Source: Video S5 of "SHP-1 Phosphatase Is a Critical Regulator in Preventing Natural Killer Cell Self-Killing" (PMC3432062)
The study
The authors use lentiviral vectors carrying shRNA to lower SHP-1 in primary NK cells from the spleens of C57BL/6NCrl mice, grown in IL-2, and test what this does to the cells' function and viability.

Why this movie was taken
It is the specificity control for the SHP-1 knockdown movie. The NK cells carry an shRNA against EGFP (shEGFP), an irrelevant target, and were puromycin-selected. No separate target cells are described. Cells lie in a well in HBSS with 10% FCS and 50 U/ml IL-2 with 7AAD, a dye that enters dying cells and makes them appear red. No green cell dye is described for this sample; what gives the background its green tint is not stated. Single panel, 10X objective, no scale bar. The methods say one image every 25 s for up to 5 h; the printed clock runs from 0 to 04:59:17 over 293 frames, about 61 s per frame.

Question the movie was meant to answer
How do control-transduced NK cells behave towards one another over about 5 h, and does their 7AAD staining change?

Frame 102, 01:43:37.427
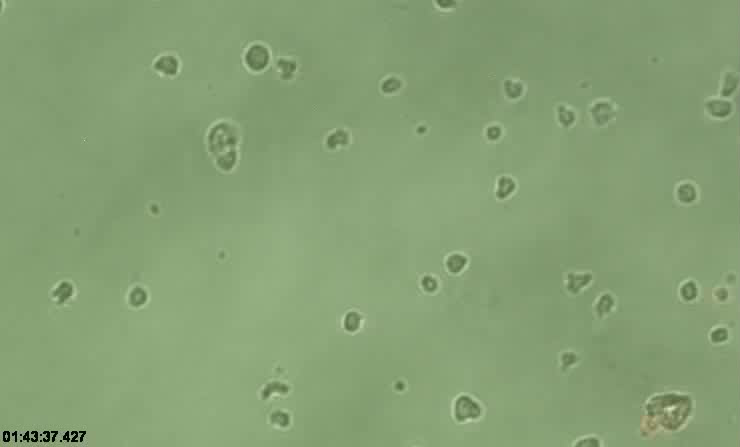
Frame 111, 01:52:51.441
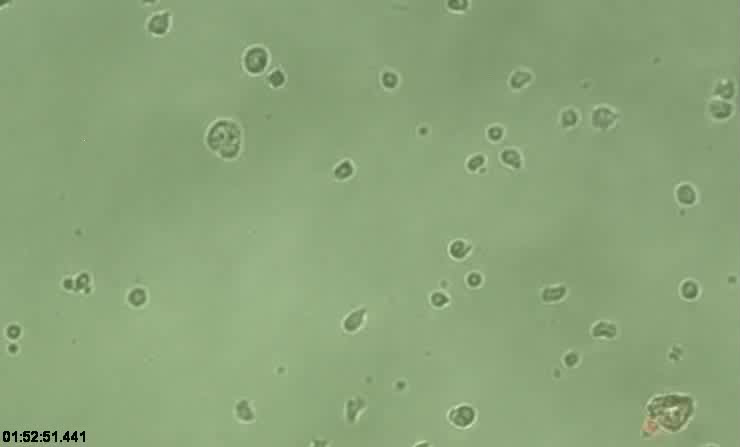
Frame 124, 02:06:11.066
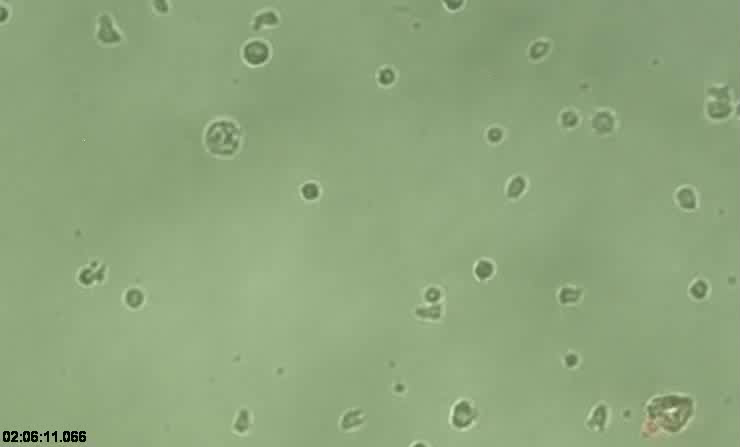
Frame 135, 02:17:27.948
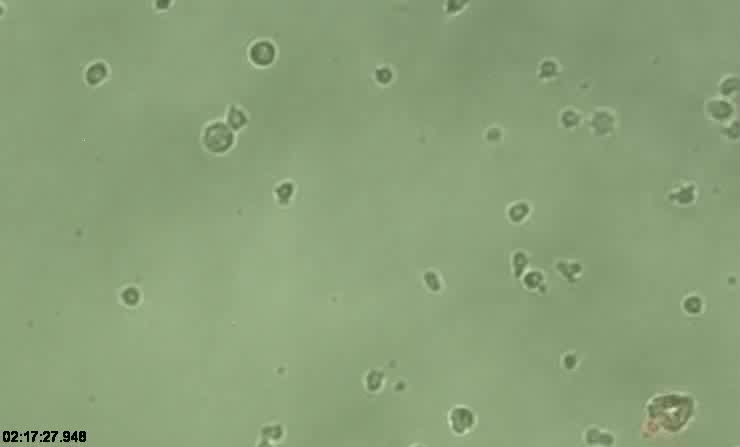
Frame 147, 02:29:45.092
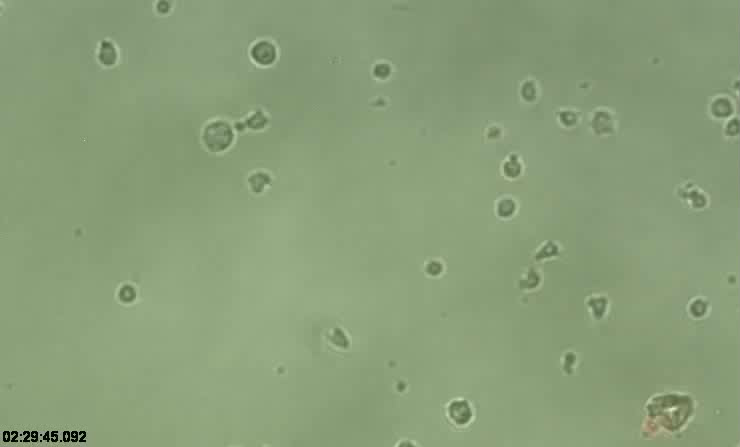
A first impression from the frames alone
A large cell with a small neighbour beside it for hours rounds up, then shrinks and stains while the neighbour stays intact. Seen: a small cell lies next to or against this larger cell in most sampled frames from about 1:33. The larger cell is pale and irregular for hours, is smooth and bright-rimmed by about 4:32, then shrinks, pales and looks faintly 7AAD-positive at 4:57-4:59. The small cell remains unstained. The notes treat the neighbour as merely close at the end, so this long association was not weighed. With the upper-left giant, this makes two large cells that fail beside a persistent small cell that survives. Inference: delayed killing, engulfment-like probing of an already sick cell, or chance. Against killing: there is a gap at the moment of failure, the neighbour may have been replaced, and other attended large cells survive.

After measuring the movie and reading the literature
Large control NK cell dies after long companionship
In a control movie said to show no pairing or killing, a small NK cell touches a larger one for up to two hours, and about 25 minutes after they part the larger cell suddenly shrinks; because one of five small dying cells followed, long out of contact, collapses as abruptly, the movie cannot say whether the neighbour caused it.

The cause cannot be tested in this film: there is no granule, calcium or perforin control, and too few large cells (about five) for a death rate. What follows separates what is seen from what is inferred.

Seen, in one pair: the upper-right large cell and one small neighbour can be followed without a break. They lie close but apart until about frame 150, appear to touch from about 154 to 266, and are apart again from 268. At 260-262 a third small cell wedges in and leaves; the large cell blebs, rounds by 266 and moves off. About 25 minutes later, between frames 291 and 292, its area falls from 313 to 185 pixels and a faint red signal starts; the neighbour is unchanged. The file ends one frame later, so dye uptake is weakly supported.

A second large cell, upper left, also collapses in one frame with a surviving small cell attached. So 2 of 2 failing large cells had a companion, and 2 of 2 collapsed in a single frame. This counts against my preferred reading. Of five small cells that I followed to death, only one, at (471,57), collapsed in a single frame, 91 frames after its last near contact; the others faded over several frames or had no clear drop. Two more were clearly out of contact, one with no contact in 192 frames; the remaining two had near contacts earlier. Thus cells in this culture die without a neighbour, and one did so abruptly, but no unattended large cell was seen to die.

In the mock movie, one giant cell with small cells attached from about frame 60 remains intact at frame 293. For that cell, long attachment was not lethal. The mock film shows no red signal in the frames sampled, so it says nothing of 7AAD.

Inferred: spontaneous late death beside a sticky bystander, about 60%; delayed killing by the neighbour or visitor, about 25%; probing of a failing cell, about 12%. These are judgements.

The source paper states that shEGFP cells formed no conjugates and did no killing. Its Figure 5H enlarges this same pair at 02:05, before close contact and nearly three hours before the collapse. Figure 3B already shows dying shEGFP cells, and Figure 4 shows low shEGFP degranulation, equal to mock, which makes killing uncommon but not impossible.

The nearest outside work opened, on activated human NK cells, finds average conjugation of 65 and attachment of 110 minutes; slow, multi-contact NK killing is also known. The contact here is ordinary. What is left as new is small: the pair used to illustrate a quiet control later touched for up to two hours, and one of the two cells then collapsed.

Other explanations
1. Delayed killing by the neighbour or third visitor: about 25%. For: contact, bleb, rounding, separation, then sudden lysis 25-30 min later; both large failures (2 of 2) attended; activated NK contacts last this long in other systems. Against: one small cell collapsed alike after 91 frames without contact; the attended mock giant survived (1 of 1 followed); shEGFP CD107a is only about 1.4-3% and equals mock, although that does not exclude rare events.
2. Neighbour probing an already failing cell: about 12%. For: large cell pale and irregular before contact. Against: it later has a bright round outline; paleness may be spreading or focus; no uptake seen.
3. Artefact (splice, swap, landing of a drifting dead cell): about 3%. For: a red cell drifts by at frame 289. Against: collapse is within 5 px of the same place and the large cell is not seen elsewhere; 291 to 292 has an ordinary frame difference.

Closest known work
Nearest: PMC3432062 (source; passages and Figures 3-5 opened): same movie and same pair, reported as no conjugate or killing; left as new is only the later contact and collapse of this one pair. PMC3945532 (passages opened): IL-2-activated human NK cells stay conjugated on average 65 min and attached 110 min to 293T; same contact scale, different species and targets. PMC5216932 (passages opened): slow FasL killing after several contacts under 4 min, granule killing after 10-20 min contact; tumour targets with reporters. PMC8410835 (passages opened): additive sublethal hits by CTL. PMC4820656 (passages opened): NK microwell screen, spontaneous target death as a confound. PMC3464457: searched inside for fratricide and death terms, no match.

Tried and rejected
Neighbour replacement: rejected by unbroken tracking and strips. Contact for the full 3.5 h: rejected. My own earlier claim that several solitary cells die just as suddenly: narrowed after a check to 1 of 5 small dying cells, and only two to three of five are clearly out of contact. Mock movie as a 7AAD negative: rejected, no red in the sampled frames. The (722,114) survivor is dropped as evidence, because its close neighbour is itself 7AAD-positive. Core-radius gaps are unreliable because halos inflate them and early segmentation fragments the pale cell. The 28 px cutoff is my choice, uncalibrated, and can count a cell's own blebs. Not done: attended versus unattended death rates; full scoring of S2 and S6.

